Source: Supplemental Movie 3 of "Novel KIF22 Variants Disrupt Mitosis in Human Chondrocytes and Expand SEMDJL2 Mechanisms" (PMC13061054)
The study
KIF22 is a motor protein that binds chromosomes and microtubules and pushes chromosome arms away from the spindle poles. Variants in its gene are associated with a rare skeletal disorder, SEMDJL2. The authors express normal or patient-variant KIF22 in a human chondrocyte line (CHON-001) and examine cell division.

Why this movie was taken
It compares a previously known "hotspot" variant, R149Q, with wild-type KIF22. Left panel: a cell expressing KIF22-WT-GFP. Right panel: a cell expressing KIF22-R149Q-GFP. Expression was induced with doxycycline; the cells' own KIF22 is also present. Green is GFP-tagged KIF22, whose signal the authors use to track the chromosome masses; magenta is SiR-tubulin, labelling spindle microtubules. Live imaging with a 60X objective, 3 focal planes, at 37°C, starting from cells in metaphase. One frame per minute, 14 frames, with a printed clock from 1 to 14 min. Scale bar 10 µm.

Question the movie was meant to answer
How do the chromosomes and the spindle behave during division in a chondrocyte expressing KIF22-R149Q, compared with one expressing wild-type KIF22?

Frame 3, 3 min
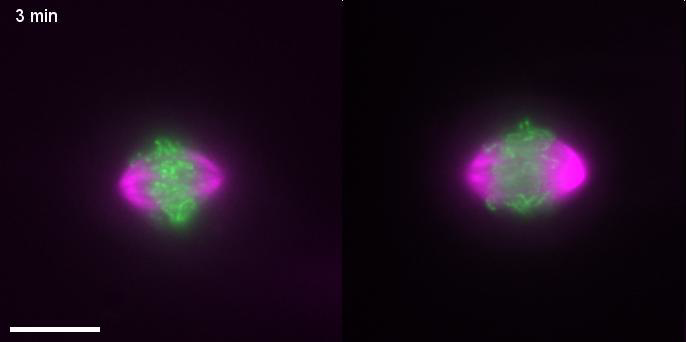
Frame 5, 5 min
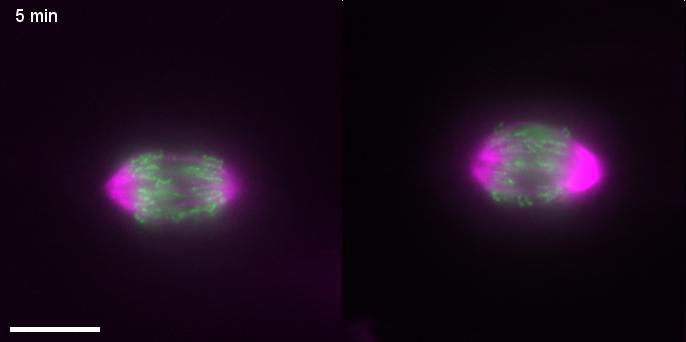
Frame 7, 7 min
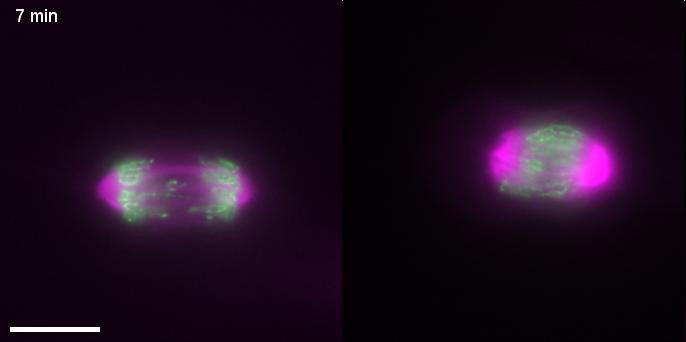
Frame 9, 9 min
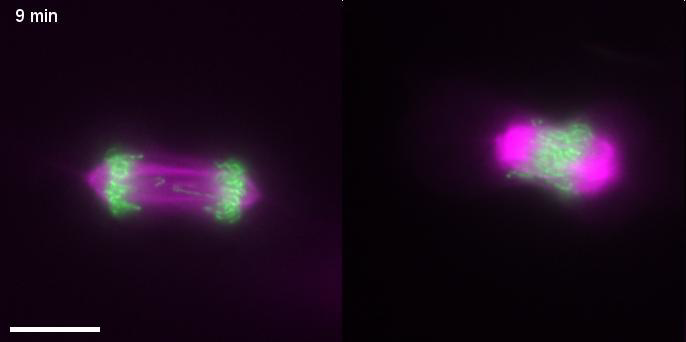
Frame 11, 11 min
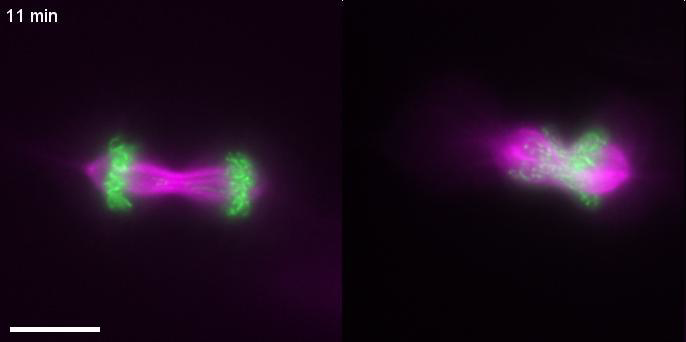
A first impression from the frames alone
R149Q chromosomes recoil to a roughly metaphase-like distance from both poles and then stop. Frames: at 4-5 min the arms lie about 2 µm from the dimmer pole but about 3-4.5 µm from the brighter one. By 7 min the dense mass sits about 3.5-4 µm from both, close to the roughly 4-4.5 µm seen at 1 min. Established: at metaphase, arm ejection balances kinetochore pull. Inference: a motor that is never switched off may restore a fixed chromosome-to-pole set point after cohesin is cut, so recongression would relax to the old balance and then stop. An unbounded push would not stop there. On this view the one-sided recoil corrects an initially one-sided advance. These are rough distances by eye in one cell.

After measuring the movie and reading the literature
Chromosome recoil is real; no resting distance shown
In one cell making the disease form of KIF22, the chromosomes first spread toward the spindle poles and then draw back, almost only on one side, but only 1 of 8 half-spindles in 4 recoiling cells held its starting distance from the pole for even two frames, so a built-in resting position is not shown.

The decisive test of this idea, 3D tracking of poles, centromeres and DNA across many R149Q cells and doses, cannot be run on these movies. The test that could be run went mainly against it: after recoil, 0 of 4 cells regained their metaphase gap on both sides, and 1 of 8 half-spindles held it for two frames.

When a cell enters anaphase, KIF22 is normally switched off and chromosome arms follow their kinetochores to the poles. In the single R149Q cell they do not. I measured the gap between each pole and the facing edge of the chromosome mass. By 5 min it had shrunk from 3.7 to 2.3 µm on the dimmer left side and from 4.4 to 3.3 µm on the right. The mass then narrowed from 8.9 to 6.1 µm, and by 9 min both gaps were about 3.7-3.8 µm. The left recoil is real; the right one, 0.4 µm, is within uncertainty. WT shows no recoil.

The return is a crossing on the right: that gap fell again to 2.7 µm. The left gap kept growing as its pole blurred and the cell furrowed. At 7 min the left gap was still 2.7 µm, not the stated 3.5-4.

Mass narrowing recurs in E222Q, P144T and R49Q with KIF22 knockdown, but not in R49Q control or either WT cell. At the narrowest point 7 of 8 sides fell 0.4-1.9 µm short of their metaphase gap. Two results favour the reader: the R149Q left side does return, and the largest post-spread gap correlates with the metaphase gap (r = 0.82, p = 0.013). But the pre-recoil gap correlates too (r = 0.75), as a shared pole-edge error would give, and sides are paired. Some shortfalls are no larger than the error. A probably tilted R49Q control cell shows gaps growing about 1 µm without recongression.

The source paper plots mass separation and spindle length for 23 R149Q cells and blames persistent ejection force; its figures and supplement show no anaphase chromosome-to-pole gap. Thompson et al. 2022 already described reversal, later separation and poles drawing together with this variant, plotted mass-to-pole distance, and proposed a microtubule-density limit. Their centromere-to-pole distances were unchanged, so kinetochore fibres shorten while arms are held back, which argues against a restored metaphase balance.

Seen: recoil and a transient match in one cell. Untested: cause and any resting distance. What is left as new is a question, not a finding.

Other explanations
1. Soft arm-to-pole limit set by microtubule density: proposed by Thompson, with no memory of metaphase. Compatible with the best explanation; about 50% that it contributes; not testable here. Monopole DNA peak of about 3.0 µm is a different measure.
2. Projection and focus: axis rotation and blur of the left pole. In R49Q control siRNA (projected metaphase pole distance 7.8 µm, probably tilted) gaps grow from 2.0/1.6 to about 2.9/2.9 µm without recongression. Against it as the whole story: the mass narrows by about a third while pole distance falls about 7%. About 70% that it distorts the numbers, above all left-side values after 9 min; about 10% that it makes the recoil.
3. Set point restored: predicts a plateau at each cell's own metaphase gap. Seen on 1 of 8 sides for two frames, 0 of 4 cells on both sides. Correlation r = 0.82 is for it but not specific. About 5%.
4. Sister linkages pulling masses together: arms span the midzone; no marker tests this. About 10% as main driver.
5. Furrow squeezing: furrow appears at about 9-10 min, after most of the recoil; fits the later split, not the recoil.

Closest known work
PMC9302971 (Thompson 2022, opened) is nearest: same R149Q variant in HeLa and RPE-1. Same: poleward start, reversal toward the centre, later separation; poles stall and approach; separation at 7 min falls with KIF22-GFP level; mass-to-pole and centromere-to-pole distances plotted by half-spindle (Fig 5H, I; text and legend read, figure not seen). It already proposes that microtubule density near poles triggers reversal. Left as new: only the unproven question whether arms come to rest at each cell's own metaphase distance; the passages read do not test it.
PMC13061054 (source, opened): chondrocyte version.
PMC3969274 (opened): checkpoint and Cdk1 reversion to a prometaphase-like state; not a distance measurement in the passages found.
PMC11233920 (abstract only): mutant Kif22 in chondrocytes, spindle shape and proliferation.
Soeda 2016, Su 2016 and Wolf 2006, cited by Thompson for recongression, were not found in the searches and not opened.

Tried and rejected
Whole-mass, core and texture edges: the half-max trend is stable; the texture edge differs because an arm tip stays near the left pole. PCA axis failed in short media-2 spindles; replaced by a two-pole axis, unreliable once the spindle bends (E222Q from frame 12, R149Q frame 13). Pole threshold shifts gaps by about 0.5-1.3 µm but not the left-recoil trend. First recoil-versus-metaphase test used one setting (r = 0.69 narrowest, 0.64 widest); repeated over many settings with three frame choices, which gave the stronger r = 0.82 for the maximum gap and r = 0.75 before recoil. R49Q + siRNA left side shows no gap recoil although its mass narrows, because poles converge. Not possible: 3D tilt correction, dose test, centromere positions.

